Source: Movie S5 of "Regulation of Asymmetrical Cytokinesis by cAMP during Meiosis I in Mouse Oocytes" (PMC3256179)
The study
The authors raise intracellular cAMP in cultured, denuded mouse oocytes (ICR mice) with dbcAMP (a cAMP analog), IBMX (a phosphodiesterase inhibitor) or forskolin (an adenylate cyclase activator), and follow the first meiotic division.

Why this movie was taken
It is one of the live recordings of single oocytes used to track chromosomes and cell division. In this experiment oocytes that had already undergone germinal vesicle breakdown were put in medium with 0.6 mM dbcAMP or 1.0 mM IBMX and imaged; the text indicates a treated oocyte, but the caption does not say which drug. Red is DNA (chromosomes) stained with Hoechst 33342; grey is differential interference contrast. It is a single panel, with parts of neighbouring oocytes also in view. Images were taken every 15 min with a 20x objective; the clock at upper left (hours:minutes:seconds) runs from 0 to about 18 h. No scale bar is given.

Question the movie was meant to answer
How do the position of the chromosomes and the shape of the cell change over time in a treated oocyte, and what is the outcome of the division?

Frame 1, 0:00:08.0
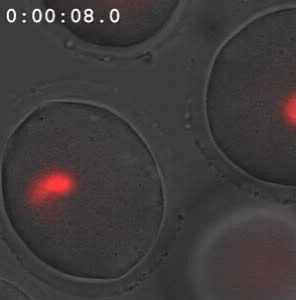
This mouse oocyte has passed germinal vesicle breakdown and is in the early part of meiosis I. Its Hoechst-stained chromosomes form one condensed cluster, with no nuclear outline around it. The cluster has a compact, bright part and a fainter extension toward the nearest cortex, probably chromosomes out of focus or not yet gathered on a plate. The spindle is unlabelled, so its stage and orientation cannot be read directly.

The large cell sits inside its zona pellucida, stripped of cumulus cells. In other work, high cAMP acts through PKA to keep CDK1 inactive and hold the oocyte in prophase; when cAMP falls, the nuclear envelope breaks down and a spindle assembles. Actin then moves the spindle to the cortex, where division expels a small polar body and saves most of the cytoplasm for the egg. Adding dbcAMP or IBMX after breakdown bypasses the prophase block and asks whether cAMP also affects spindle positioning, cortical behaviour and the asymmetry of division.

The chromosomes already lie off-centre, yet still separated from the cortex by cytoplasm. One frame cannot tell whether they are migrating or whether the nucleus was eccentric from the start. The cell is a slightly uneven oval, with no furrow or polar body visible, so division lies ahead.

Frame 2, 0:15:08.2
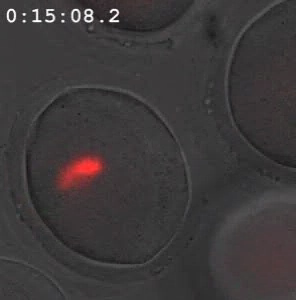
The oocyte is still gathering its chromosomes, and they have not moved measurably toward the cortex. The whole field, neighbours included, shifted together, so position has to be judged against the oocyte's own outline. On that basis the cluster stays off-centre at nearly the same distance from the nearest cortex, with at most a slight inward shift.

The Hoechst-stained mass has become tidier: the faint haze on its flank has largely gone, and the bright part and its extension now form a more continuous, slightly bent bar. This fits bivalents being drawn together by spindle microtubules. In mouse oocytes generally, this takes hours because the spindle self-organises from many microtubule-organising centres without centrioles. A small rotation or focus change could give the same appearance, so a metaphase plate cannot be called yet.

The cell keeps its uneven oval outline, with no cortical bulge or furrow. Fifteen minutes is too short to infer a drug effect on migration.

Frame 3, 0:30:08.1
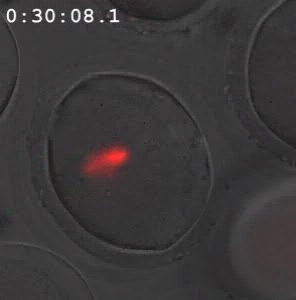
The oocyte is still organising its bivalents near their original site, with no migration toward the cortex. Measured against its own outline, the chromosome mass keeps its distance from the nearest cortex or lies very slightly deeper, a difference too small to call movement.

The Hoechst-stained mass has lost its bend and is now a straighter bar, but its cortex-facing half remains fainter and broad, and haze has returned along one flank. That weakens my earlier reading of the haze's loss as tidying; bivalents are probably still shifting on the spindle, or the mass is tilting through the focal plane. If the bar is a forming plate seen edge-on, the unlabelled spindle would lie across it, roughly parallel to the nearest cortex, but this is a guess.

The cortex keeps its smooth, uneven oval shape without a bulge or furrow. In untreated mouse oocytes, too, migration usually begins hours after breakdown, so this stillness says nothing yet about cAMP.

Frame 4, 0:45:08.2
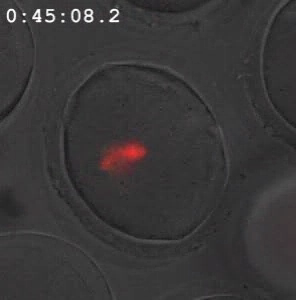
The oocyte is still rearranging its bivalents without carrying them toward the cortex. After allowing for another shift of the whole field, the chromosome mass stays at essentially the same off-centre place within the cell outline, so the spindle, if one has formed, is not yet migrating.

The Hoechst-stained mass is no longer a straight bar. It is bent and lumpy again, with a broad bright end toward the cell interior, a narrower arm toward the nearest cortex, and faint haze on the inner side of the bend. This weakens my earlier suggestion of a forming plate seen edge-on, because that straightness did not last. Bivalents probably remain spread in depth and are being pushed and pulled by microtubules whose poles are still sorting out, as is typical of mouse prometaphase I; tilt or a focus change could contribute.

The cortex shows no furrow or polar-body bulge, and a drug effect still cannot be judged.

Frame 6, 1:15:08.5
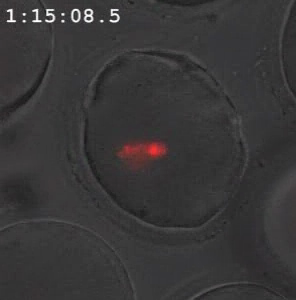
The oocyte's chromosome mass is turning more than it is travelling. Measured against the cell outline, its cortex-facing end holds roughly the same distance from the nearest cortex. Its bright inner end swings sideways over the half hour, mostly in the first 15 minutes, so the bend opens into a straighter, beaded bar. Probably the microtubules are reorienting the whole chromosome-spindle assembly while bivalents still shift within it, though tilt or focus change could contribute. The faint Hoechst haze on one flank persists, so some bivalents probably lie out of focus or off the main row, and a stable metaphase plate still cannot be called.

The cell surface, smooth until now, looks uneven and partly doubled on the side away from the chromosomes. This might be mild cortical wrinkling, or the surface pulling back from the zona, but a focus shift could look similar. It is not a furrow or polar body, and one drug effect cannot be singled out yet.

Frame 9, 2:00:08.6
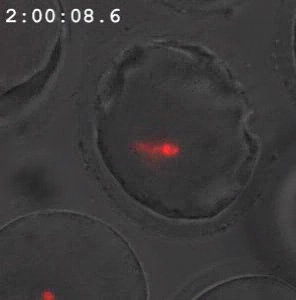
The oocyte's surface is buckling on the side away from the chromosomes, while the cortex beside them stays comparatively smooth. A dent on the far flank appears by 1:30 and becomes a notch, and a second fold deepens at the upper shoulder. This progression supports cortical wrinkling over the focus shift I considered earlier. The cell's cross-section falls by about 4% meanwhile, and a neighbour's cortex also draws away from its zona, so both cells are probably losing volume in the shared medium and folding spare membrane. Uneven actomyosin contraction could add to this, but nothing here reports it. Several dents beside an undivided chromosome mass do not make a cytokinetic furrow.

Relative to the cell outline, the chromosome mass drifts by about a twentieth of the cell's width, more along the nearest cortex than toward it. Cytoplasm displaced by the changing surface, or slow cell rotation, could explain this as well as spindle movement.

The Hoechst bar looks slimmer with less haze, so bivalents may be gathering, but its far arm stays faint and a metaphase plate remains unproven.

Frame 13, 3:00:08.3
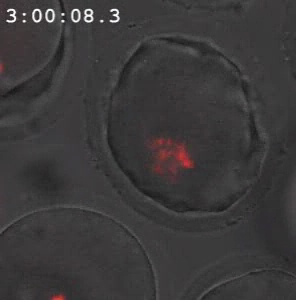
The oocyte's chromosome mass opens steadily over this hour, from a slim bar into an arch and then a broad, perforated patch of separate Hoechst clumps. Its length stays similar while its width a little more than doubles. This fits a flat or ring-like array of bivalents turning from edge-on toward face-on as the spindle, or the whole cell, rotates. In other mouse oocytes, prometaphase bivalents do form a belt around the spindle. Real scattering of bivalents by unstable microtubule attachments remains possible, so the slimness I read at 2:00 as possible gathering may have been only the viewing angle.

The mass spreads mostly to one side, bringing that edge closer to the nearby cortex, while its opposite edge barely moves within the cell. This is not clear migration.

The cortex becomes smoother: the far-flank notch flattens and the shoulder dent fades, although the upper fold persists. The cell's cross-section does not regrow, so the folds are being taken up without the cell swelling back, or, if the cell rolled, some have passed out of view. No furrow or polar body has formed.

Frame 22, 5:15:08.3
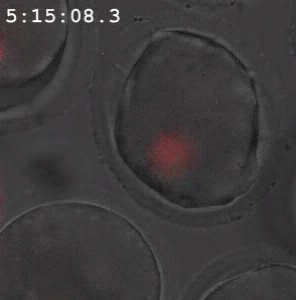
The oocyte's bivalents pass out of the focal plane as one tilted group, so this is probably a change in depth rather than chromosome decondensation. Sharp Hoechst clumps first mark the interior-facing side, then at 3:45 to 4:00 the side nearer the cortex. By 5:00 all have blurred into a round haze. That sweep supports a tilted, partly face-on array, although its exact form is lost. The haze resembles a nucleus, but no nuclear boundary or nucleolus appears.

Movement of the spindle along the viewing axis could explain this. However, neighbouring oocytes' chromosomes also blur or disappear over the same period, so focus drift probably contributes. Within the cell outline, the Hoechst mass ends about a twentieth of the cell's width closer to the nearest cortex, a gain made by 4:00 and not extended, too little to call migration given the blur.

The far-flank bulge draws in and the outline becomes smoother and narrower. The cell's cross-section falls by another 5% or so, so it is probably still losing volume while its spare cortex is taken up, with the same caution about focus. No furrow or polar body is visible.

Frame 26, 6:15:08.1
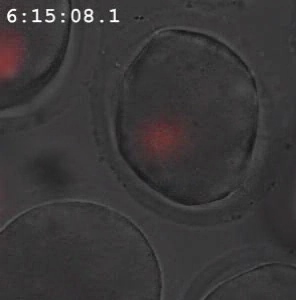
The oocyte's chromosome mass is now travelling, but alongside the nearest cortex rather than toward it. Over the hour its centre shifts by a little under a tenth of the cell's width, after allowing for the small field shift, mostly in one direction. The gap to the nearest cortex hardly changes. Actin usually drives the spindle to the surface in mouse oocytes, but sideways travel is not in itself a fault: in this study's recording of an oocyte that completed meiosis I normally, the chromosomes also slid a long way around beneath the cortex before dividing. Cell rolling or cytoplasmic flow would look similar. A neighbour's Hoechst signal advances toward its own edge in a different direction, so field drift alone cannot explain both movements.

The Hoechst haze briefly narrows into a tilted streak at 5:45, then rounds again. Bivalents may have turned partly edge-on, but the blur prevents judging alignment or anaphase.

The cortex keeps its shape, with a small crease still present on the lower far flank and no furrow or polar body.

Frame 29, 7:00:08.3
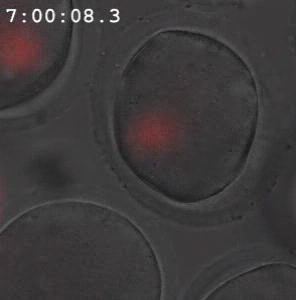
The oocyte's chromosome mass now has a modest component of movement toward the nearest cortex. Its blurred Hoechst centre shifts gradually by about a twentieth of the cell's width over 45 minutes, and unlike the previous hour, the gap to the surface narrows. A neighbour's chromosomes move the opposite way, toward their own edge, so stage drift cannot explain both. This could be the start of spindle migration, which in other mouse oocytes is driven by actin and usually occurs several hours after breakdown. Cell rolling remains possible, and the blur hides the spindle axis.

The cortex on the far lower flank loses its last crease between 6:30 and 6:45, leaving a smoother, rounder outline. The cell is not swelling back, because its cross-section still edges down and is now about 12% below its value at 1:15. The folds have therefore probably been taken up by a cortex fitted to a smaller cell, although a small rotation could also hide the last one. There is no furrow or polar-body bulge, and neither chromosome alignment nor anaphase can be judged.

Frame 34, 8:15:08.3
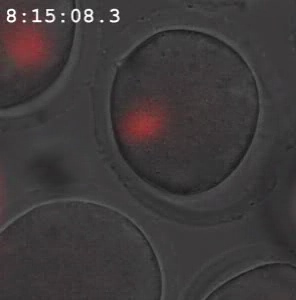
The oocyte keeps its chromosomes near the closest cortex and closes the remaining gap only slightly. Most of that gain comes in the first 15 minutes, and the mass then nearly stalls rather than continuing a steady migration, so the start of migration I suggested at 7:00 remains uncertain. From 7:45 the Hoechst haze tightens into a brighter oval tilted toward the surface. Bivalents may be gathering or turning edge-on, but a neighbour's signal also brightens by the end, so refocusing probably contributes. If the oval is a plate seen edge-on, the unlabelled spindle would lie roughly along the cortex rather than pointing at it. There is one mass, so no anaphase is visible.

The cell rounds up as its lower end draws in and its chromosome-side cortex swells outward, meeting the flatter shoulder at a sharp kink by 7:45. Probably cortical tension is being redistributed, with local adhesion to the zona or a residual fold holding the kink. Without a matching indentation opposite, it is not yet a cytokinetic furrow.

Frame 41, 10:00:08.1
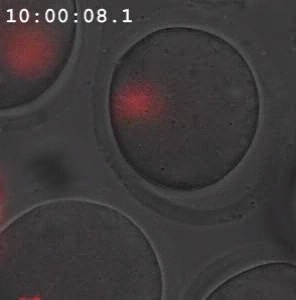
The oocyte's chromosome mass holds almost still for about an hour and a quarter, then slides along the nearest cortex between 9:30 and 10:00, toward the shoulder. It covers roughly a sixth of the cell's width overall, while the gap to the surface narrows only slightly. The kink's remnant stays in place on the cortex, so simple rolling of the whole cell in the viewing plane is unlikely. The spindle is probably being carried by cytoplasmic flow or by an actin drive that pushes it sideways, but the unlabelled spindle and actin leave this a guess.

The Hoechst oval loosens into a rounder haze as it moves, so the tightening I noted at 8:15 was not lasting evidence of alignment. Tilt or depth change could explain this, and no anaphase separation is visible.

The shoulder kink gradually smooths and the cell rounds slightly, confirming a relaxing fold rather than an ingressing furrow. About ten hours into imaging, no polar body has formed.

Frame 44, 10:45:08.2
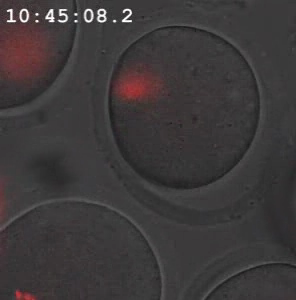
The oocyte keeps carrying its chromosomes along the cortex toward the shoulder, but the slide slows. The Hoechst mass covers roughly another twelfth of the cell's width, over half of it in the first 15 minutes. The gap to the nearest surface barely changes, so the movement is still mainly sideways, as it also was late in meiosis I in the study's normally dividing oocyte. Cytoplasmic flow or actin pushing on the spindle could drive this, but the movie shows neither.

As it slows, the mass tightens into a bright core with a fainter flank reaching inward. Bivalents may be gathering or turning edge-on, in which case the spindle would probably lie along the cortex. One neighbour's signal becomes more diffuse meanwhile, so the tightening is not a uniform refocusing, though depth change remains possible. A similar oval loosened earlier, so alignment is unproven.

The last trace of the shoulder kink disappears, leaving a smooth cortex. The single mass shows no anaphase separation, and there is no furrow or polar body.

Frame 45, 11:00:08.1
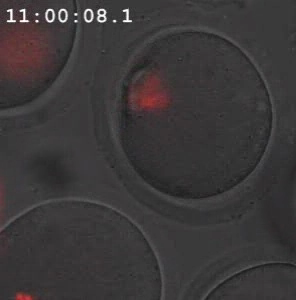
The oocyte's cortex abruptly reorganises over the chromosomes, the first surface change confined to that site and possibly the start of division. After hours of slow reshaping, within 15 minutes the smooth contour becomes doubled, with a dark crescent outside a curved inner edge that hugs the Hoechst mass. This could be a protrusion or early furrow seen obliquely, or a flattened, folded cortex; a separate polar body cannot be called.

The whole cell also shifts away from that side by nearly a tenth of its width, while its zona and neighbours stay put. Probably a cortical bulge, partly out of focus, is pushing against the zona, or actomyosin contraction is repositioning the cell.

Relative to the cell outline, the chromosomes barely move. Their mass changes from an oval into a triangle, with a bright base and a fainter arm along the cortex. Bivalents may be starting to separate, but tilt could do the same, and no two sets are resolved.

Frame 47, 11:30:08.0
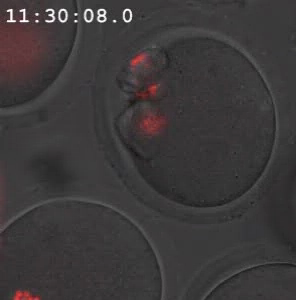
The oocyte has entered anaphase I, and its spindle axis appears to lie along the cortex rather than pointing at it. Most of the separation is fast: by 11:15 the single Hoechst mass has become a compact bar near the shoulder, a broad middle band and a faint haze farther along the cortex. By 11:30 the outer two are over a third of the cell's width apart, supporting my guess that the triangular shape was early separation. The middle material remains between them, so these are probably lagging chromosomes, although a multipolar spindle or overlap in depth could also give three groups.

The surface follows: two lobes now bulge beside the outer sets, with a cleft at the middle chromosomes. In other mouse oocytes, nearby chromatin triggers cortical protrusion through Ran-GTP and actomyosin, so two sets beside the cortex could raise two bulges. The cleft is probably an ingressing furrow, one-sided because the spindle is cortical, and it may trap chromosomes. The lobes' connection to the cell is unresolved, so polar bodies cannot yet be counted.

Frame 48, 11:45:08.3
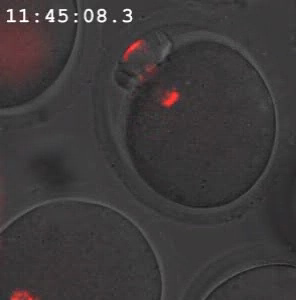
The oocyte swings its division axis toward the perpendicular of the cortex, and is now pinching off a small cell at the shoulder. At 11:30 the line joining the two main Hoechst sets still lay about 50 degrees from the local perpendicular; now it lies within about 10. The sets stay about as far apart as before, while that line turns by about 25 degrees and slides toward the shoulder, so this is mainly rotation rather than further separation. The inner set also tightens from haze into a bar parallel to the outer one, the usual face-to-face arrangement of late anaphase or telophase I.

The lobe beside the inner set has flattened back into smooth cortex, so the two lobes I described at 11:30 are not two polar bodies. In mouse meiosis II, a spindle lying along the cortex similarly raises two bulges, and one collapses as furrow ingression and attraction to the cortex turn the spindle (PMC8448345). A related mechanism probably acts here. Untreated meiosis I spindles lying obliquely at the cortex can also divide asymmetrically once one pole anchors (PMC6168559), so the turn alone is no sign of a drug effect.

Two fainter clumps remain at the neck, probably lagging chromosomes at risk of being trapped. Complete abscission cannot be judged, and the small folded lobe alongside may be a bleb.

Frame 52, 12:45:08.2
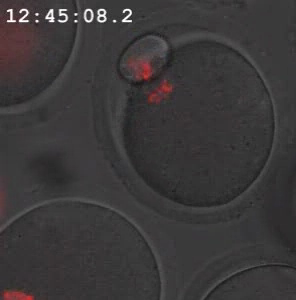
The oocyte has all but completed a strongly asymmetric division, leaving a polar body about three-tenths of its own diameter. The small cell keeps its folds until 12:15, then smooths into an oval with a continuous dark border as its cortex relaxes. The side lobe merges into it, supporting my bleb reading. The furrow looks closed, but DIC would miss a thin midbody bridge.

The two main Hoechst sets stay as opposed bars until 12:00 and loosen by 12:15, when they are still about two-fifths of the oocyte's width apart. They then close to about a sixth by 12:45. Probably the anaphase spindle is disassembling and its pull is gone. The egg's set becomes two separate clumps just beneath the polar body without forming a nucleus, which fits direct passage into meiosis II; the new spindle is unseen.

The lagging clumps hardly move: they stay at the polar body's base, and the polar body's own set fades from its far side as the patch around them brightens. The outer set has therefore probably collapsed onto the laggards, which lie on the polar body's side of the furrow. This could leave the egg aneuploid, but overlap in depth prevents counting.

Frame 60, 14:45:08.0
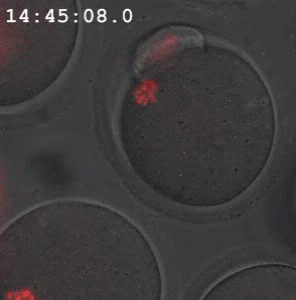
The oocyte keeps its retained chromosomes condensed and is probably assembling its second meiotic spindle, without returning to interphase. Its two Hoechst clumps join into one rounded cluster by 13:00. At 13:15 only, two or three small clumps appear in the gap between the polar body's base and this cluster. By 13:30 the gap is clear and the egg's Hoechst signal has risen by about a third, while the polar body's is slightly lower. The lagging chromosomes have therefore probably slipped back into the egg, which would mean the neck is still open, although depth changes could mimic this.

The egg's cluster resolves into a rosette of separate dots with a paler centre by 14:00. This fits prometaphase II or a plate seen nearly face-on, but neither spindle nor alignment is proven. The cluster also slides out from under the polar body to the bare cortex beside it, by about a twelfth of the cell's width. The polar body's centre shifts the opposite way, so rigid rotation cannot explain both; cortical flow or actin pushing on the spindle might.

The polar body stays oval until 14:00, then flattens into a crescent over the oocyte by 14:45, probably because its cortex loses tension beneath the zona. Its chromatin blurs into a streak, from decondensation, degeneration or defocus.

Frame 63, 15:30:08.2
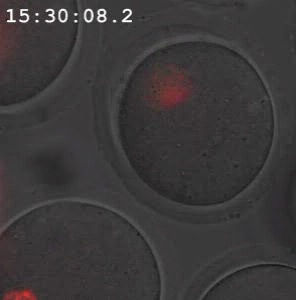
The oocyte appears to take its polar body back. Between 14:45 and 15:00 the small cell and its dark border vanish, while the oocyte's dented cortex rounds out into the space it occupied. The polar body's chromatin reappears inside that contour as a compact clump beside the retained set, which argues against the degeneration I raised earlier. A polar body rolled above or below the oocyte could look similar, but the lost border and filled contour favour fusion. Probably a cytoplasmic bridge persisted and widened, so the crescent at 14:45 was likely early regression, and the furrow I thought closed at 12:45 was not sealed.

The two chromatin sets then converge by 15:15, leaving one small streak nearer the cortex, and blur into a single haze by 15:30, deeper in the cytoplasm. Neighbouring chromosomes stay comparatively sharp, so general defocus is not enough; movement in depth is likely. No nuclear boundary appears. If fusion is complete, the oocyte has kept both products of anaphase I, but a shared spindle is unproven.

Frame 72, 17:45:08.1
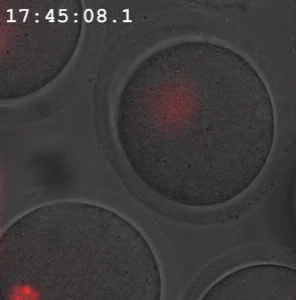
The oocyte remains a single round cell, and its chromatin drifts away from the cortex. No polar body or border reappears in nearly three hours, which strengthens fusion over a polar body rolled out of view. The division therefore appears to have failed after nearly completing: a small polar body formed, then was taken back.

The main Hoechst mass moves inward by roughly a tenth of the cell's width, slowly and mostly after 16:15, while broadening and fading. One neighbour's chromosomes stay sharp, so movement in depth probably contributes; decondensation is possible, but no nuclear boundary appears. The spindle has probably lost its hold on the cortex, or is being carried by cytoplasmic flow.

A small, sharper speck lies apart from the mass, on its cortical side, from 15:45 to 16:15, with a similar one at 16:45 to 17:00, then none is distinct. It may be chromosomes left out of the main group, perhaps the earlier laggards, but their identity cannot be traced. Without a control oocyte, this recording alone cannot attribute the failure to raised cAMP.

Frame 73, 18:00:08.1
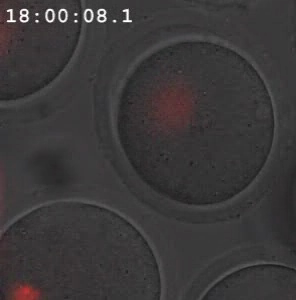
The oocyte ends the recording as a single round cell that did not visibly change in this last quarter hour. Its Hoechst mass stays a broad haze, off-centre and clear of the cortex, and the inward drift noted at 17:45 does not continue beyond a shift too small to count. A neighbour's chromosome clumps also soften slightly here, so fine differences in blur say little about chromatin state. No nuclear boundary, new furrow or polar body appears.

The outcome is therefore a division that began with chromosomes separating along the cortex, turned, formed a small polar body and then apparently lost it by fusion. The cell has probably kept both anaphase I sets, and would be roughly diploid in chromosome content rather than haploid. Whether they share a meiosis II spindle remains unseen. Raised cAMP might have weakened spindle anchoring or abscission, but that is a guess that needs untreated controls.

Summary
A mouse oocyte in meiosis I normally uses actin to bring its spindle to the cortex, then discards half its chromosomes in a small polar body. This oocyte began after germinal vesicle breakdown with condensed, off-centre chromosomes. Until about 3:00 the chromosome mass turned and changed shape more than it travelled, while the far cortex buckled. The folds later smoothed as the cell's cross-section fell by about 13% by 8:00. From 5:15 to 10:45 the blurred mass moved mainly alongside the nearest cortex and closed the gap only a little. At 11:00 the overlying cortex reorganised. By 11:15 to 11:30 chromosomes separated mostly along the cortex, beneath two lobes. By 11:45 the division axis had turned nearly perpendicular to the surface, one lobe had regressed, and a polar body formed with chromatin left at its neck. It looked separate by 12:45, but at 13:15 chromatin lay in the gap beneath it and then probably rejoined the egg's set. The polar body flattened by 14:45 and vanished by 15:00, probably by fusing back. The two chromatin sets converged by 15:30, then drifted inward. The oocyte ended at 18:00 as one round cell.

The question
The movie answers the question partly. The chromosomes started off-centre, moved mainly sideways near the cortex (5:15 to 10:45), separated mostly along it (11:15 to 11:30), and ended off-centre and deeper (17:45 to 18:00). The cell buckled (1:15 to 2:00), shrank and rounded up, bulged into two lobes (11:30), budded one small polar body (11:45 to 12:45), and became round again (15:00 onward). The division was therefore asymmetric but apparently not maintained. In the study's recording of an oocyte that completed meiosis I normally, chromosomes also slid along the cortex before dividing, so that slide is not the clear difference; there, a polar body formed between about 13:15 and 13:45 and was still present at 18:00. In another recording, captioned as furrow regression, a similar small polar body with chromatin at its neck opened broadly back into the oocyte about five hours after it formed. Fusion here is well supported, but a single focal plane cannot prove it. The spindle is unlabelled, depth is uncertain, and this recording contains no known untreated oocyte, so it cannot show that raised cAMP caused this outcome.

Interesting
First, the anaphase axis turned between 11:30 and 11:45 as one of two lobes flattened, from about 50 degrees off the local perpendicular to within about 10. Late rotation may rescue asymmetry when the spindle lies along the cortex. Untreated meiosis I spindles can also enter anaphase obliquely at the cortex and still divide asymmetrically (PMC6168559), so this need not be a drug effect. I am fairly sure of the turn, but not of its mechanism. Imaging labelled tubulin and actin in three dimensions, with acute inhibition of actin or myosin II, would test it.

Second, the polar body disappeared over two hours after its furrow looked closed. Chromatin had lain at its neck and appeared in the gap at 13:15, before the egg's Hoechst signal rose by about a third. Trapped chromosomes might have kept a cytoplasmic bridge open. Fusion is likely, but this cause is speculative. A membrane marker, a midbody marker and dye transfer between the cells would test for a bridge; comparing oocytes with and without laggards would test the cause.

Third, the cortex buckled away from the chromosomes from 1:15 and smoothed by about 7:00, while the cell became smaller rather than swelling back. A neighbour's cortex dented and recovered on a similar schedule, and the normally dividing oocyte also lost roughly 9% of its cross-section by 10:00. Volume loss in culture is therefore likelier than a fault peculiar to this cell. I am fairly sure of the folding and moderately sure of the shrinkage, because it rests on one plane. Three-dimensional volume measurements, myosin imaging and vehicle controls would test this.

